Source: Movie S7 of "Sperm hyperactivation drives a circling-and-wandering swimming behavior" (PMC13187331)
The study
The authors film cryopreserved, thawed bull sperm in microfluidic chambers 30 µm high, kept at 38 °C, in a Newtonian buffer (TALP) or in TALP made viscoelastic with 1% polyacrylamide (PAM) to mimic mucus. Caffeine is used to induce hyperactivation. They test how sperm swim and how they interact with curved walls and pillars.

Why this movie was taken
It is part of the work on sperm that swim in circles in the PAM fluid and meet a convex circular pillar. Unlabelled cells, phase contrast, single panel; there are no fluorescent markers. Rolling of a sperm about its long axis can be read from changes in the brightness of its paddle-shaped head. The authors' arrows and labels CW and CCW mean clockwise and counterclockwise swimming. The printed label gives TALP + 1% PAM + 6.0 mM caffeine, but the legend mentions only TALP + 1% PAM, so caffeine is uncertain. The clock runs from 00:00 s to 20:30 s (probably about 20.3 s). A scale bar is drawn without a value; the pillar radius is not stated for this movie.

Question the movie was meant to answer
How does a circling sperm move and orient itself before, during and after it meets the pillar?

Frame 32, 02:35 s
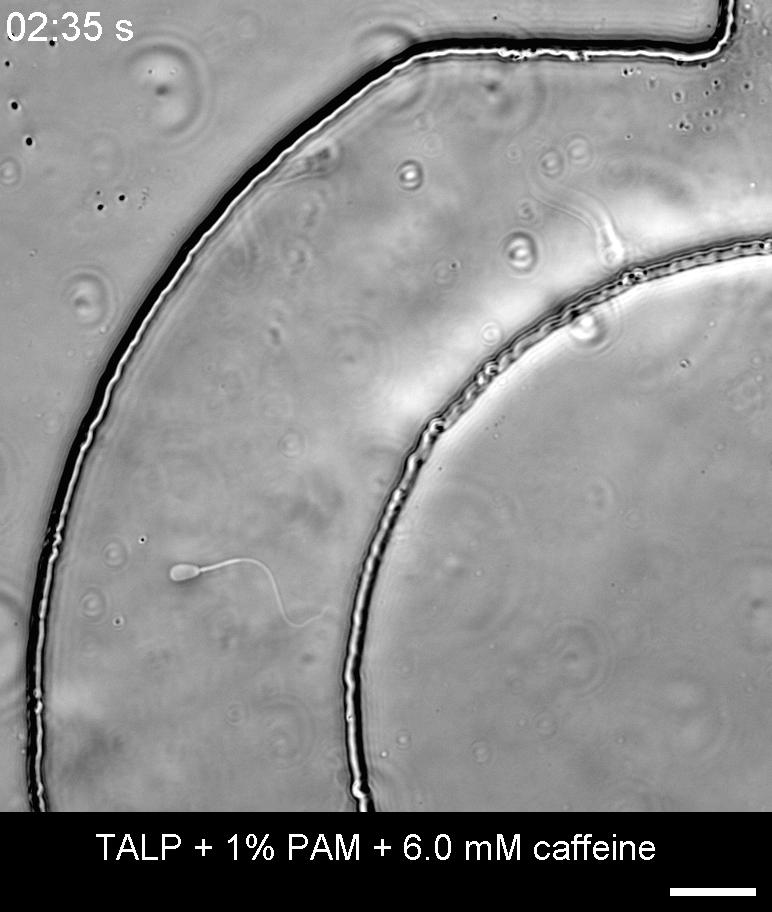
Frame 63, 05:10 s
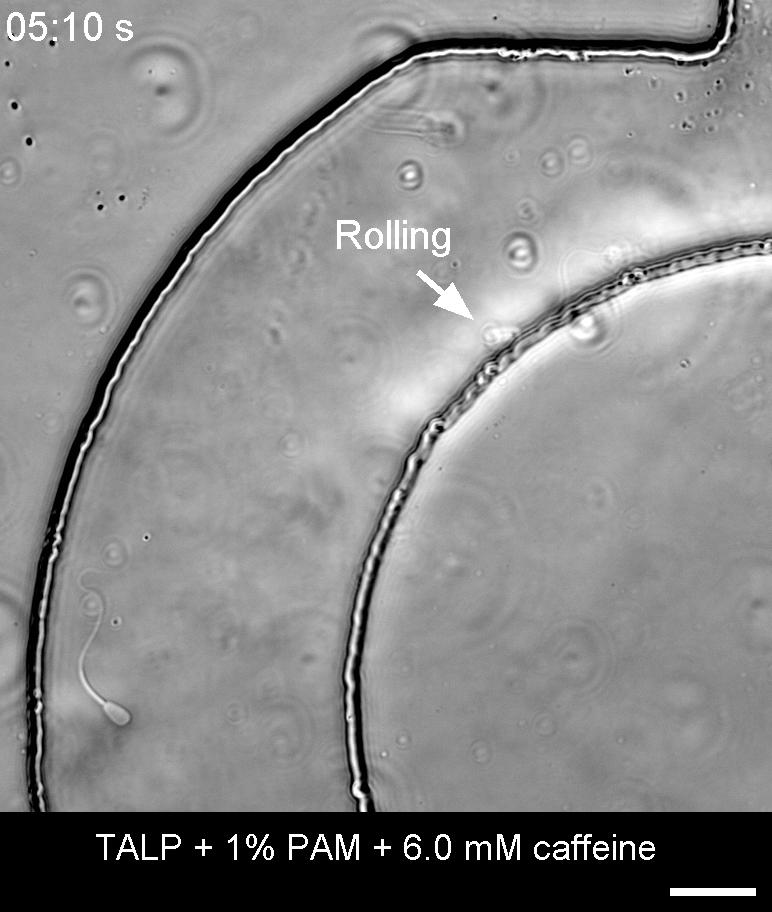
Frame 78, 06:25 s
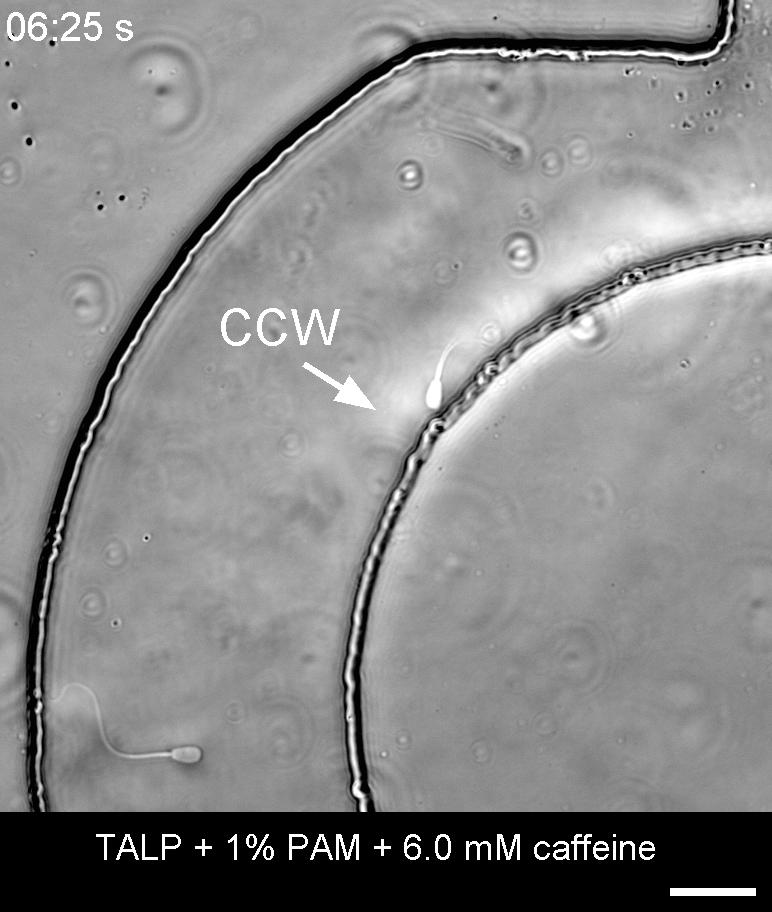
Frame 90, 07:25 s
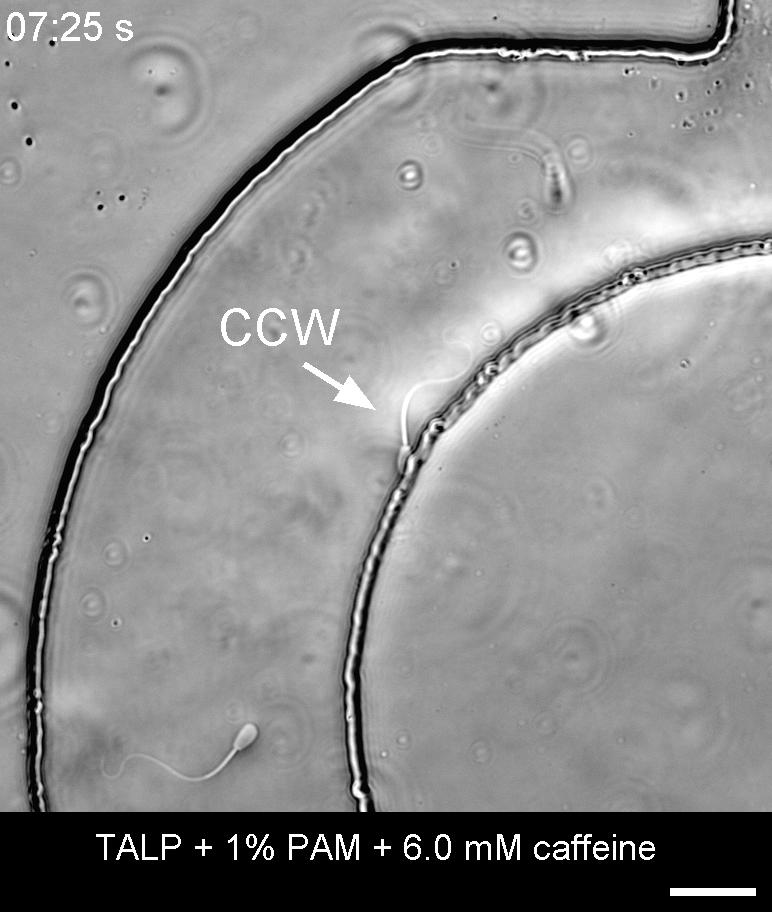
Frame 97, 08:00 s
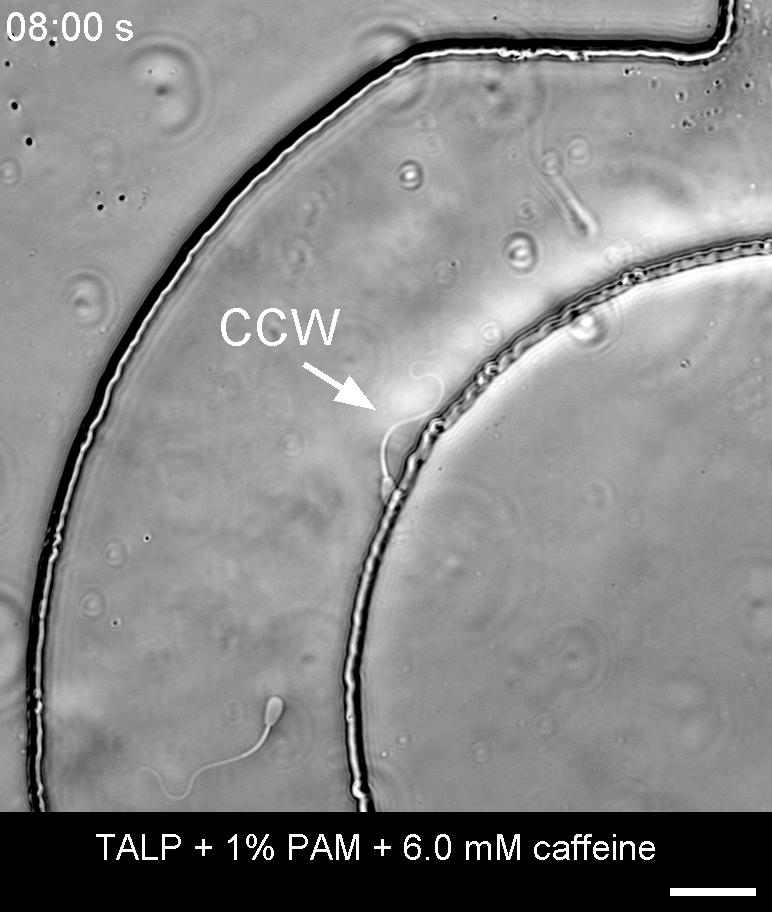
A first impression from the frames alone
Two cells take nearly the same path to the same stretch of pillar, but only one reverses. Seen: the third cell at frame 63 is almost where the marked cell was at frame 1. Both curve clockwise and reach the pillar nearly head-on, within about a head length of the same place. The marked cell stays almost perpendicular to the wall for over a second before lying along it (frames 29-57). The third seems to swing parallel sooner (frames 111-127), though its head is hidden. The marked cell shows edge-on heads and ends counterclockwise; the third leaves clockwise. Inference: wall position, approach side and initial handedness are nearly matched, so the outcome must depend on something finer, such as beat phase at contact, depth, dwell time or beat vigour. A longer blocked dwell could let beat torque go into rolling instead of advance.

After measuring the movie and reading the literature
Two matched pillar arrivals, only one sperm reverses
Two clockwise-swimming bull sperm hit nearly the same stretch of a pillar and only one rolled and left counterclockwise, a contrast the paper already prints for that same cell, which had slid off clockwise without reversing on an earlier visit.

What fails first. The proposed cause, longer dwell at the wall, cannot be tested here: the record holds three clockwise contacts by two cells and a single reversal. My own extra idea, that handedness follows depth, was tested in Movie S6 and did not hold, although crowding makes that test weak.

What is seen. Two sperm circle clockwise from almost the same place and strike the pillar nearly head-on, 16 and 9 degrees off the normal, about 25 pixels apart, roughly a head length. The marked cell leaves counterclockwise along the pillar; the third slides for about 30 frames and peels away clockwise. Background subtraction shows the third head throughout. The marked cell's tip stalls for about 9 frames, the third's for about 4, with an error of about 2. Fig. S10b implies about 25 frames per second, so the stall is probably a third of a second rather than over a second (inferred). Edge-on heads, the sign of rolling, were seen only in the marked cell, though the third was viewed mainly on alternate frames. General brightening near the pillar is halo, shared by both.

The marked cell also sharpened after it rolled: its midpiece narrowed from 4.7 to 2.1 pixels, while the third stayed at 5 to 6. This suggests a change of depth. Against leaning on it, the in-focus circling cell scores 4.6 on the same measure, and whole-cell sharpness overlaps between cells near the pillar. Crossing to the opposite face is an inference from one cell.

What is already printed. The paper states that temporary rolling at contact reverses chirality. Figs. 4b and S10b show the same marked cell visiting the pillar earlier, sliding off clockwise, then looping back, rolling and becoming trapped. That within-cell pair is a better control than the third cell, and shows that fixed cell traits do not alone decide the outcome. In mouse sperm, single rolls were already known to flip clockwise circling to counterclockwise.

What is left. The matched third cell, the stall difference and the sharpening are not in the passages I read, each with one example. The two cells also differed in speed along the wall, 6.5 against 4.3 pixels per frame, so they were not matched in all but dwell. My reading: a real contrast, mostly in the source, with its cause open.

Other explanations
1. Longer blocked dwell causes the roll. FOR: stall about 9 versus 4 frames (1 versus 1). AGAINST: error about 2 frames; A also moved faster along the wall afterwards (6.5 versus 4.3 px/frame); order cannot separate cause from a differently seated cell. Untested; 20%.

2. Depth or flat face alone sets handedness, rolling incidental. FOR: in this movie, by eye and sharpness in open fluid, blurred states are CW (A before, C) and sharp states CCW (A after, B): 4 of 4 states in 3 cells. AGAINST: A's narrowing follows the roll; S6 shows no sorting; 8 + 8 hand-seeded S6 tracks overlap, 0.56-0.89 CW versus 0.75-0.96 CCW; sharpness of B and C overlaps near the pillar. 12%.

3. The focus change is field tilt or location along the pillar. AGAINST: A sharp at about (406,456), C doubled at about (430,355), about 35 µm apart; sharp CCW cells lie near the upper pillar in S10b at 0.00 s. Not ruled out by a matched-position test. 15%.

4. Halo brightening read as rolling. The general brightening is shared by A and C; thin black edge-on heads were seen in A only. 5%.

5. Beat phase at contact. Untestable: C about 0.2 cycles/frame, A no clear peak.

6. Local wall texture or the 8 µm offset in contact site. Not excluded; by eye in Fig. 4b, A's two visits reached the wall about 20 µm apart, so site is confounded with outcome there too.

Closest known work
Nearest: PMC13187331 (source, opened): same movie and cell, reversal by temporary rolling, and the cell's own non-reversing visit.

Nearest outside: PMC4354980 (opened, passages): mouse sperm; head side matches CW/CCW circling in >50 cells; sparse productive rolls flip CW to CCW and back, and many rolls abort. Same mechanism; differs in species, medium and lack of a pillar.

PMC8387022 (opened, passages): bovine sperm, rolling and non-rolling categories of wall encounter, temporary detention at the wall; no chirality reversal in the passages read.

Seen only as search openings, not opened: PMC6023239, PMC4667638, PMC4876399, PMC11092832.

Left as new: a second cell that arrives on nearly the same path and does not reverse, the 9 versus 4 frame stall, and the sharpening of the one reversing cell after its roll. Small, each n = 1.

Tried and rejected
Handedness versus focus in S6: both directions clearly present in the kymograph, no sorting by the automated score, overlapping hand-seeded tracks. The automated strips contain neighbouring cells, so the null is weak, but it does not support the depth idea. Midpiece width as a universal focus gauge: fails for B. Tracking of A in frames 33-46 and its first few frames was wrong and was redone or replaced; C's track is unreliable after about frame 165 near the label. A candidate S6 reversal near azimuth 40 deg was a head-on arrival that lingered and left CW, with no handedness change shown. Beat phase could not be scored.

